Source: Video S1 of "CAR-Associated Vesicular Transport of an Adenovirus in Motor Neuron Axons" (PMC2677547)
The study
The authors follow canine adenovirus serotype 2 (CAV-2), which preferentially infects neurons, in primary motor neurons purified from embryonic (E13.5) rat spinal cord. They study how it binds, enters and behaves inside axons.

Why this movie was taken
It is the basic live recording of the virus in motor neurons, with no drug or mutant protein. Virions were labelled directly with the dye Cy3 (CAV-Cy3, red); neurons were incubated with them for 45 min and then filmed by time-lapse confocal microscopy (63x objective). There is one panel and one channel; the neuron itself is not labelled. The text gives 100 frames at 0.2 frames/s, i.e. 5 s apart, about 8 min. In the matching figure the cell body lies to the left, outside or at the edge of the view; that the movie has the same orientation is likely but not stated. No clock or scale bar is visible in the frames shown.

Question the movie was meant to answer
Do the labelled virus particles move in motor neuron axons and, if so, in what way?

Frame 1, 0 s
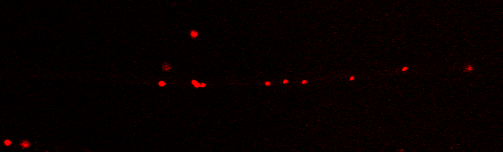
An axon of a motor neuron is carrying, or at least holding, CAV-2 virions after 45 minutes of exposure. The axon is unlabelled, but the Cy3 puncta trace its likely course: ten lie along one narrow, gently bent line, including a group of three that touch. A capsid is only about 90 nm wide, so each punctum is blurred by diffraction and could be one virion or several sharing an endosome.

In other work, CAV-2 binds the adhesion molecule CAR on neurons and travels in axons inside endosomes of neutral pH [PMC6449469]. Axonal microtubules point their plus ends away from the cell body, so dynein pulls cargo toward the soma and kinesins generally carry it outward [PMC11880050]. A virus entering far from the nucleus needs such transport, because diffusion along an axon would be far too slow.

The movie tests whether these particles use that machinery: do they run, pause, reverse or stay put? One frame cannot say, nor can it separate internalised virions from those still bound to the membrane. Several puncta lie off the line; these are probably stuck to the substrate or on other, unseen neurites, and the dim, diffuse one near the axon is probably out of focus. If they stay still, they will serve as fixed references for movement within the axon.

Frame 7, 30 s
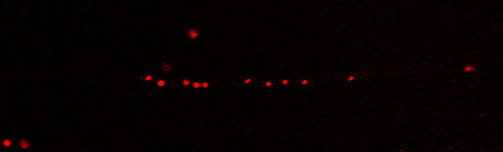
The axon is moving some virions quickly while holding most in place. The outermost on-line punctum except for the one near the far end travels the same way in every interval, by uneven steps with a slow one at 10–15 s. It passes all the virions in its path and covers about half the field in 30 s. A second, first seen at 20 s, follows in the same direction at least as fast. If the soma lies where the matching figure puts it, both runs are retrograde.

Such sustained, one-way movement excludes diffusion and fits dynein on microtubules, though motors are not shown. The runners pass slightly to one side of the stationary virions, probably along another microtubule or the other side of the axon.

One virion of the touching trio separates, returns by 25 s and leaves again, so the three are not one cargo. This short shuttling could reflect opposing motors or a loose tether. Virions holding position may be paused or still surface-bound. The off-axon particles stay put, ruling out stage drift.

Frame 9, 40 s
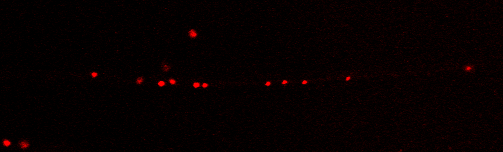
The axon keeps moving virions in the probable retrograde direction, but each runs at its own changing pace. The leading virion nearly stalls from 30 to 35 s while the second crosses about an eighth of the field and catches the shuttling trio member, making one enlarged punctum. By 40 s this has resolved into separate particles ahead of the trio's two remaining members. Overlap followed by separation suggests passing or a brief encounter, not lasting fusion of endosomes.

The simplest assignment has the leader speeding up again, but at 5 s intervals the second could have overtaken it, so identities are uncertain. Either way, the former trio member has now advanced well beyond its usual range, making the loose tether suggested earlier less likely. Stalls between runs probably reflect changing motor engagement or obstacles.

The held virion nearest the far-end one only jitters, by well under 1% of the field, and its neighbours hold still. The dim advancing particle has probably shifted in depth rather than lost Cy3.

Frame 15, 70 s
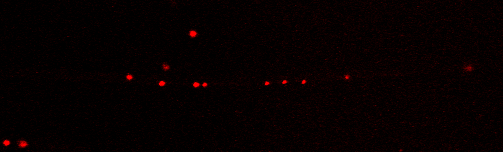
The axon sends its leading virion out of view toward the probable soma, while the other two runners slow at different times. The leader covers about a tenth of the field between 45 and 50 s, then is gone at 55 s. The dim virion behind it runs fast, almost stalls from 50 to 55 s, then advances unevenly. It is missing at 70 s and may have left the field or dropped out of focus.

The former trio member passes a stationary virion by 45 s, then only creeps in short steps with pauses. It sharpens by 70 s, more likely by returning to focus than by gaining cargo. One virion thus switches from shuttling to a run to near-arrest, so each cargo's transport state is changeable, perhaps as dynein engagement varies or obstacles intervene.

The trio's smaller remaining member shifts slightly and returns. The more distal virions essentially hold position, and no new runner appears, so traffic here is intermittent.

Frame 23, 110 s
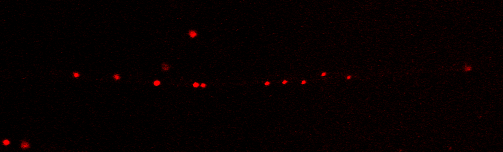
The axon now carries virions in both directions. One enters from the probable soma side at 90 s and travels outward to 110 s, covering about 4% of the field per 5 s before slowing. This run is anterograde if the orientation holds, so probably kinesin-driven. It could be one of the virions that left earlier and has reversed, or a different one; unlabelled identity leaves this open.

A new inward runner is distinct beside the far-end virion at 95 s. It crosses nearly a quarter of the field by 105 s, about three times the outward virion's pace, then slows. It again passes to one side of a stationary virion, supporting a separate track. The far-end punctum remains, so the runner came from farther out or left a cluster there.

The former trio member nearly halts after 75 s, resuming with a small step by 110 s. The previously still virion just distal to it shifts inward after 100 s, but only by about 1% of the field. It is therefore held loosely rather than rigidly anchored; so small a shift does not show a motor-driven run.

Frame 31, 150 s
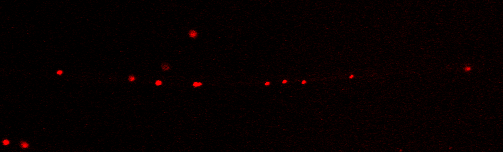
The axon reverses some of its cargo as well as sending virions both ways. The outward virion takes one more anterograde step by 115 s and holds there at 120 s. By 125 s it has left that place, and a particle lies about 12% of the field nearer the probable soma edge; by 130 s that one is gone too. The simplest reading is a switch from kinesin-led to dynein-led movement within one 5 s interval, after a pause, at a pace typical of inward runs. A loss of focus together with a new arrival is less likely but possible.

The inward runner slows at 115 s, then accelerates, covering about 15% of the field between 125 and 130 s. It touches a stationary virion at 130 s but is beyond that one and the former trio member by 135 s. It nearly stalls at 145–150 s, so its motors remain capable of fast transport between slow phases.

The former trio member, until now a net inward mover, steps outward after 135 s, perhaps because opposing motors share its carrier. The trio's smaller remaining member shifts outward and returns to its partner by 150 s, a confined shuttle. The other virions hold position, and the inward creep noted just distal to the former trio member has not continued.

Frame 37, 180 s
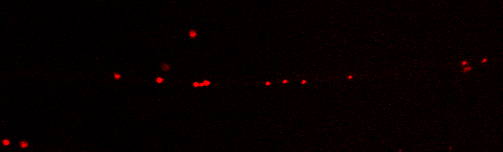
The axon now sends a bright virion, or endosome of several, rapidly outward. It enters from the probable soma side at 160 s and speeds up, crossing about 16% of the field from 170 to 175 s and nearly as much in the next interval. It passes four virions, including the trio's remaining pair, and is beside that pair at 180 s. If the orientation holds, this probable kinesin run matches the fastest inward runs, so the slower outward pace at 90–110 s was not a limit of that direction.

The inward runner restarts after 155 s and meets this cargo at 165 s, slightly to one side, then probably leaves the field. Side-by-side passing again suggests separate tracks. The former trio member resumes net inward movement in small steps and sharpens at 180 s.

A virion enters from the distal side at 170 s and passes the far-end punctum. By 180 s two separate particles lie near that punctum, both farther out than the entrant was at 175 s. The simplest reading is one reversal plus a new arrival. The other distal virions hold position.

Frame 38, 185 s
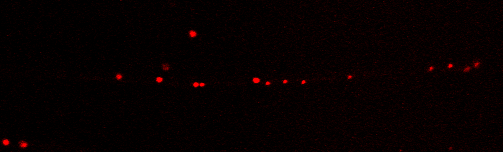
The axon keeps carrying the bright cargo outward while several virions from the distal side head the other way. The bright cargo leaves the trio's remaining pair, which stays where it was, so their contact at 180 s was a passing encounter, not capture or fusion. It covers about 10% of the field, down from about 16% at its fastest, and is now just short of the next stationary virion, slightly to one side. Its motors may have slowed or paused briefly within the interval.

At the distal end, three virions now accompany the dim far-end punctum, where there were two, so at least one more has arrived. If they kept their order, the earlier two each moved about 7% of the field inward, probably by dynein, and the newcomer follows. One overtaking the other is also possible. On the simplest reading, the suggested reversal was brief. Three arrivals close together could mean that inward cargo is released in groups, but so few may also coincide by chance. The other virions essentially hold position.

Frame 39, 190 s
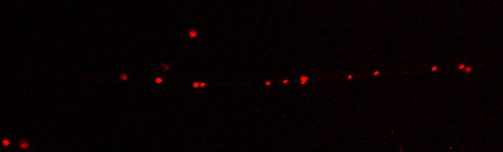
The axon keeps the bright cargo moving outward at about the same pace, roughly 10% of the field for a second interval. That fits a steady, slower probable kinesin run better than the brief pause suggested at 185 s, though 5 s sampling cannot exclude one. The cargo passes two stationary virions without moving them and now overlaps a third, lying slightly to one side. This repeats the off-line passing seen earlier and supports separate tracks.

From the distal side, one virion runs inward toward this cargo. If order was kept, the leader covered about 11% of the field and the second about 3%. Alternatively, the second overtook a nearly stationary leader, covering about 15%, within the range of earlier fast runs. The newest arrival has probably passed the far-end punctum. Neighbouring virions thus differ in pace, suggesting that each carrier's motors are controlled separately.

The former trio member takes a small outward step and blurs, probably shifting in depth. The other virions hold position.

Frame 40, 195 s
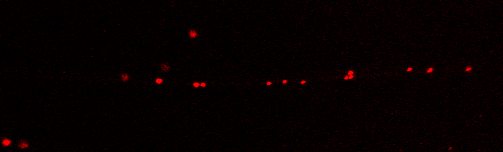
The axon is now carrying virions both ways past the same stationary one. The bright cargo advances about 9% of the field outward for a third similar interval, supporting the steady probable kinesin run over a pause. It clears the virion it overlapped at 190 s, leaving that one in place, and reaches the next stationary virion, again slightly to one side.

The leading inward runner has probably just arrived there too: it is gone from its previous place, and three separate lobes are now packed together. On that reading it covered about 6% of the field, slower than the 11% suggested before. The contact is probably a chance crossing, though a local obstacle could also gather cargo.

Behind it, the two other inward virions advance about 5% and 6% if they kept order; one overtaking the other remains possible. The far-end punctum stays put, confirming that the newest arrival passed it. All three inward runners thus remain mobile, probably on dynein, while the other virions hold position.

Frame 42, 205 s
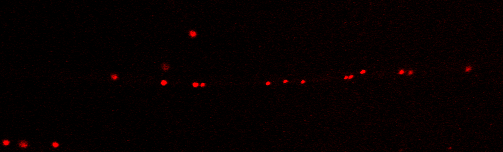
The axon's bright outward cargo ends its steady run. It clears the crowded site by 200 s, but over the next 5 s no particle ahead goes far enough outward to continue that pace. The simplest reading is that it met the two inward virions, took a place between them after about 10% of the field, then stalled; the frontmost of the two meanwhile ran on inward by about 6%. Identities could have swapped in this encounter, so a brief reversal is possible.

The leading inward runner has probably stopped beside the stationary virion, since two lobes remain there for 10 s. This weakens the earlier chance-crossing view and favours a pause or local obstacle.

The former trio member resumes inward after 200 s, sharpening, while its distal neighbour creeps outward. Away from this line, a new particle beside two fixed ones advances about 3% of the field. It is probably in another neurite, though drift in the medium remains possible.

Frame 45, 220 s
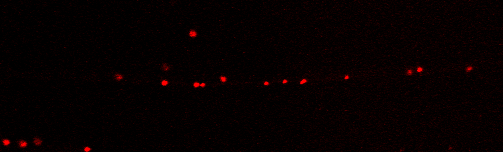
The axon restarts cargo that had stalled, so the crowded site was a temporary stop. The frontmost inward virion runs about 9%, 11% and 7% of the field in successive intervals, probably on dynein, passing the paused pair and three stationary virions slightly to one side. Behind it, one of the paused pair, probably the leading runner, edges inward and then covers about 7% to reach the next stationary virion. Its partner stays, so the pause was reversible.

The bright outward cargo overlaps the dim virion beside it at 210–215 s, then emerges on its far side by 220 s. The dim virion barely moves, so this was slow passing, not fusion, and a reversal now looks less likely.

The former trio member steps slightly outward and blurs. Away from this line, the moving particle advances about 6%, then stops, and a second appears behind it along the same path. That favours transport in another neurite over drift.

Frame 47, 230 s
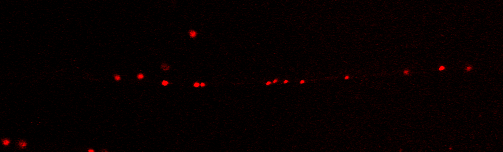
The axon keeps its frontmost inward virion on a long, probably dynein-driven run while other cargo restarts or stalls. The runner covers about 10% and then 6% of the field, passing the trio's pair and the next stationary virion slightly to one side, and slows as it nears the former trio member, which has barely moved.

Behind it, one of two touching virions leaves after 225 s and advances about 5% inward, beyond the next stationary one. It is probably the leading runner, resuming after its second stop beside another virion. A relay of short moves could look similar, but the stationary positions stay occupied, favouring passing.

The bright cargo moves outward about 5% by 225 s, then stalls short of the far-end punctum. It has therefore resumed its outward run, probably by kinesin, after the encounter. The dim virion behind it only shifts out and back.

Away from this axon, the second moving particle advances about 6–7% per interval and apparently passes the first, strengthening the case for transport in another neurite.

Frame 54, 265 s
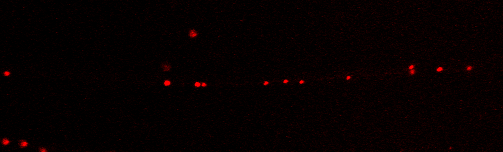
The axon clears three virions in the probable retrograde direction, likely by dynein. The frontmost runner draws level with the former trio member by 235 s, slightly to one side. By 240 s the two have separated toward the soma, about 12% and 4% of the field if the passer stayed ahead. At 245 s one is at the probable soma edge and the other has come about 11% further inward; both have gone by 250 s, having probably left the field. The former trio member's near-arrest was therefore probably reversible. It departs just as the runner passes, which may be chance or may mean that the encounter helped to free it.

The leading runner restarts too. It covers about 12%, 6%, then about 11%, passing the trio's pair and the next stationary virion, and holds almost still from 245 to 255 s, even slipping slightly outward. It then covers 12–13% in each of two intervals, regaining full speed after stopping.

A new virion emerges beside the stalled bright cargo at 260 s and moves 6% inward to the dim one. It could be a new arrival or a split from that cargo. Away from this axon, a third particle lingers near the two fixed ones, then probably advances along the shared path, supporting another neurite.

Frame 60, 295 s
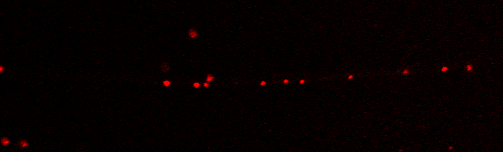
The axon now carries two virions inward in succession on its most sustained runs so far, probably driven by dynein. The virion that emerged beside the bright cargo covers about 15% of the field by 270 s, then 9–19% in every interval, reaching the probable soma edge at 295 s. It crosses over four-fifths of the field in 30 s without a visible stall.

A second virion appears between the bright cargo and the far-end punctum at 275 s. It covers about 8%, then 12–15% per interval, and is beside the trio's smaller remaining member at 295 s. Both runners pass stationary virions on the same side without displacing them, suggesting a shared track and weakening the idea that a fixed obstacle forces stops. The second probably came from farther out, making a split from the bright cargo less necessary to explain the first.

The earlier leading runner slows at the edge and is gone by 280 s. The bright cargo stays nearly stalled, and the dim virion shuttles locally, so transport is still set cargo by cargo.

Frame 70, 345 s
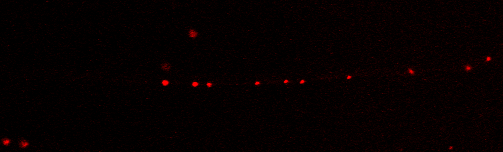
The axon finishes its inward burst, then restarts its long-stalled bright cargo outward. The second inward virion covers about 16% of the field over 10 s, then 8% and 11% in the next two intervals, and is gone by 320 s, probably past the soma edge. It slows below its earlier 12–15% per interval but picks up again without a visible stall, still consistent with dynein. No new inward runner follows, so this traffic again looks intermittent.

The bright cargo barely moves until 320 s, yet by 330 s it has most likely passed the far-end punctum, which stays put. It then slips slightly back and gains about 3% outward by 345 s. Its pause of about a minute and a half was therefore reversible, probably as kinesin regained control, with brief opposition from dynein.

The dim virion and the trio's smaller member still shuttle locally, while the virion just distal to that trio pair creeps inward. Away from this axon, a dim particle near the two fixed ones at 320 s is followed by one about 7% of the field farther on at 325 s. Another appears behind that place at 330 s and has probably advanced about 8% by 335 s. These are probably two particles in succession, again suggesting another neurite.

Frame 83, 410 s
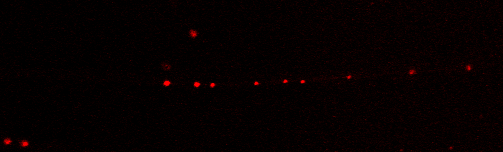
The axon falls almost silent once its bright cargo departs. That cargo is gone by 355 s, having last been just short of the distal edge. It has probably left outward by kinesin, though loss of focus is possible. No inward runner crosses over the rest of the minute. At the 9–19% per 5 s of the last burst, one would have been visible for several frames, so this is a real lull. Because the track was clearly usable until 315 s, the lull probably reflects a lack of motor-engaged cargo arriving, perhaps only by chance.

The remaining virions stay in place, but not all are inert. The trio's smaller member moves toward its partner by 360 s, then creeps outward to 410 s, in all about 1.5% of the field. The virion just distal jitters inward by under 1% at 360, 370 and 380 s and returns each time, so its earlier creep was not a lasting run. A weak tether or balanced motors could explain both.

Away from this axon, a particle is visible at 355 s. From 390 s probably two more leave the fixed pair in succession, each advancing about 7–8% of the field in 5 s, by 395 and 400 s. This again suggests another neurite.

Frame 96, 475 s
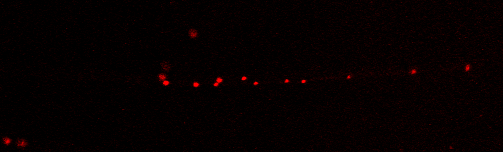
The axon ends its lull with another burst: three virions enter from the distal side within about 20 s and run inward, probably on dynein. This fits the view that cargo supply, not the track, had been limiting.

The first runner covers about 12% of the field from 420 to 430 s, then slows to about 4% by 440 s, letting the second close to within about 2%. If they keep their order, the first then pulls about 8% ahead by 450 s, stalls for 5 s, and is caught again by 455–465 s. Both average 5–6% per 5 s over this stretch, slower than the 9–19% of the last burst. By 475 s one has continued about 12% to the next stationary virion, while the other has almost stalled beside the trio's smaller member. They are therefore separate cargoes that repeatedly gain and lose ground, though which led after the last meeting is uncertain. The third, first seen dimly at 435 s, follows, advances about 7% between 465 and 470 s, then slips back outward by about 2%, perhaps under brief kinesin opposition.

All pass on the same side of stationary virions, consistent with a shared track. The trio's smaller member shuttles outward by 440 s, then partly back.

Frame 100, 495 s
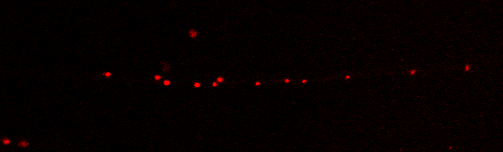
The axon keeps moving its latest burst inward, probably by dynein, but haltingly. The leading runner holds beside the stationary virion to 480 s, blurred and probably at a different depth, then restarts. It sharpens and covers about 4–5% of the field by 485 s, under 2% by 490 s, then 4–5% again, well below the 9–19% of the fastest runs.

Behind it, the third runner creeps to 480 s, then catches the one stalled beside the trio's smaller member, and they merge optically at 485 s. By 490 s one has moved on about 5%, then about 7% more, past the next stationary virion, while the other stays. Either the third runner overtook or the stalled one restarted and was replaced. Their separation argues against fusion.

The trio's smaller member still shuttles by less than 1%, and the other virions hold position. Overall, the movie shows CAV-2 moving both ways in the axon, with a probable retrograde bias, through bursts, pauses and restarts.

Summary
The axon sorts CAV-2 virions into a largely stationary set and a mobile set, probably carried by motors on microtubules. Most runs go toward the probable soma, consistent with dynein: about ten virions enter from the distal side, against two from the soma side. Two virions cross quickly from the start (0–70 s), and another passes held ones from 95 to about 165 s. Inward cargo then arrives in groups (170–185, 260–275 and 415–435 s), separated by gaps, the clearest with no inward runner at about 320–410 s. The longest unbroken run crosses over four-fifths of the field in 30 s (265–295 s). Outward traffic is rarer: one virion advances at 90–115 s, pauses, then most likely reverses by 125 s, and a bright cargo enters at 160 s, stalls for about a minute and a half (225–320 s) and leaves by 355 s, probably by kinesin. Cargoes change state individually: a member of the initial trio shuttles, runs, nearly stops and finally leaves. Moving virions pass held ones without displacing them. At 495 s the last group is still advancing, haltingly.

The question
The movie clearly answers whether the virions move: they do, in both directions, with pauses and restarts and more inward than outward runs. The 0–50, 125–135 and 265–295 s frames show directed inward runs too sustained for diffusion; 160–200 s shows the outward run. The off-axon fixed particles, nearly unchanged at 0, 150, 195, 295 and 495 s, exclude stage drift.

How they move is only partly answered. Calling the bias retrograde depends on an orientation the movie does not state. Motors, microtubules and endosomes are unlabelled, so dynein and kinesin remain inferences. Other work places CAV-2 in endosomes of neutral pH in motor neurons [PMC6449469], but this movie does not show them. Cy3 cannot separate one virion from several, or internalised from surface-bound. One field also cannot establish typical frequencies.

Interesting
1. Inward virions arrive in groups. A distal site may release endosomes together, or a local block may clear. However, the roughly ten entry times are no more clustered than random arrivals would often be, so chance is a sufficient explanation (low confidence in true bursts). Longer movies of many axons, with arrival intervals compared to random, would test it.

2. Runners repeatedly pass to one side of held virions, and nearly always the same side, in both directions, mostly by about 1% of the field; the outward cargo and one inward runner pass closer. Held virions may be surface-bound or on another track. In the study's companion movie with labelled axons, held virions also lie on the axon, so they need not be debris on the substrate. The offset is clear; the cause is uncertain. Quenching or stripping surface dye, plus labelled microtubules and membrane, would separate these.

3. "Held" virions drift slowly in opposite directions: between 0 and 495 s the trio's smaller member shifts about 2% of the field outward, and the virion just distal to the trio about 2% inward. The one just nearer the soma than the trio wanders inward by 1%, then outward by 2%, while the trio's larger member and the next two distal ones barely move. The shifts are fairly certain. They could reflect balanced motors, loose tethers or receptor diffusion in the membrane. Tracking these virions with microtubules depolymerised or dynein inhibited, alongside labelled CAR, would help distinguish them.

